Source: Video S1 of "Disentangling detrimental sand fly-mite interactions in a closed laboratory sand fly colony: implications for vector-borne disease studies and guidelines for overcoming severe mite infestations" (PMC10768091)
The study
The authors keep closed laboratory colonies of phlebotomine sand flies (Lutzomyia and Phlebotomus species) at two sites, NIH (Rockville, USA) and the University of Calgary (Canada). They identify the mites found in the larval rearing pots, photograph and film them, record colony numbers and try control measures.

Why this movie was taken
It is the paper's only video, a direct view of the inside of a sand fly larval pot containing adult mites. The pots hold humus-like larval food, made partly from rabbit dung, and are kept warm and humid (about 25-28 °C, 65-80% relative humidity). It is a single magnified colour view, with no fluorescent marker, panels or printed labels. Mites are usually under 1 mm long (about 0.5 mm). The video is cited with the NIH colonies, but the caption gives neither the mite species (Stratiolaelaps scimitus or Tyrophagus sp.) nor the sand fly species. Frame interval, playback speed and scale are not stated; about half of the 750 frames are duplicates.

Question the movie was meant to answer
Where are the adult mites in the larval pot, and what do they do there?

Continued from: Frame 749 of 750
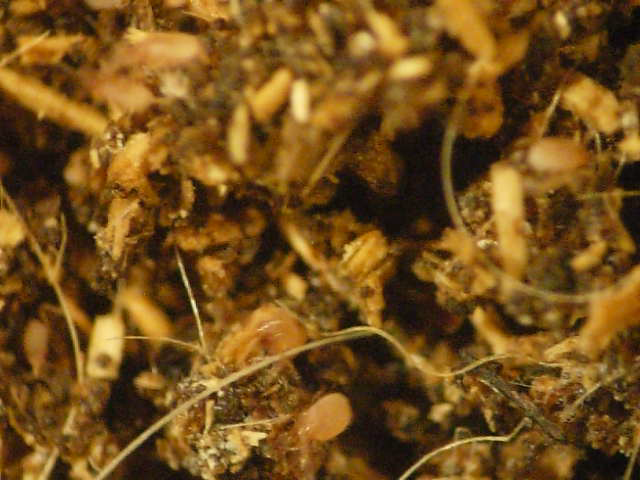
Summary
The larval pot works as a detritus food web: decomposing dung and plant matter probably support microbes and small animals, while moist crevices shelter mites. At the start (frame 1), more than ten plump adults already occupy the surface and gaps. Through frame 299 they patrol, climb fragments, enter crevices and meet repeatedly. Two lock legs at the husk's ridged end (about 15–65); later two hold a long stop there (about 227–299) and the husk rolls as they work. Camera or pot movement hides behavior around frames 299–319 and 499–517, but no mass flight is visible. In the second patch, two mites face an amber crumb (313–317), clusters form and loosen by 411, and about five ring a gap by 499. In the third patch (515–749), mites resume climbing, dislodge fragments, meet and separate; one uncovers a whitish object and later appears to drag it, while another lingers at an amber fragment. Legs spread ahead suggest searching by touch and odor. Food, prey and signals between mites remain possible attractions.

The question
The movie answers the question partly. It shows clearly where adults are: on the litter surface, among fragments and at crevice rims, in all three patches viewed (frames 1–299, 313–499 and 515–749), with some disappearing into shade (95, 749) or rising from it (299, 499). It also shows walking, climbing, moving loose litter, pausing and frequent front-to-front contact (1–299, 317–499, 609–749). It does not show what they eat. Mouthparts are hidden, and I saw no identifiable sand fly larva, clear capture or sustained mounting. The dragged whitish object (about 539–690) is the nearest thing to food handling, but it could be prey, a shed skin or chaff. Predation elsewhere or below the surface is not excluded. Smooth bodies and roaming lean modestly toward Stratiolaelaps, but species remains unsettled.

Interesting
First, mites formed an inward-facing ring at a gap (frames 411–499), beyond pairwise meetings. Hidden prey, food odor or a contact pheromone could hold them; starved Stratiolaelaps scimitus have been seen to surround prey in a group (PMC6286145). I am confident of the gathering, unsure of its cause. Excavate such sites, then offer prey, food extract, mite-conditioned litter and clean controls.

Second, a whitish, banded object nearly as long as a mite was uncovered when a flake dropped, swung when a mite's front end reached it, and later shifted along with the mite (about 539–690). I am fairly confident that it moved with the mite, unsure whether it was gripped or snagged and what it was. Film at higher magnification with marked dead larvae, shed skins and plant chips, and score which are picked up.

Third, meetings ranged from brief front-to-front touches to a leg-locked bout (about 15–65) and front-to-rear following at the crumb (about 339–377). They may let mites recognize one another, contest food or inspect mates. Contact is clear, its function speculative. Film sexed, marked mites, compare mite-extract-coated and clean dummies, and test whether blocking foreleg sensory tips changes meetings.

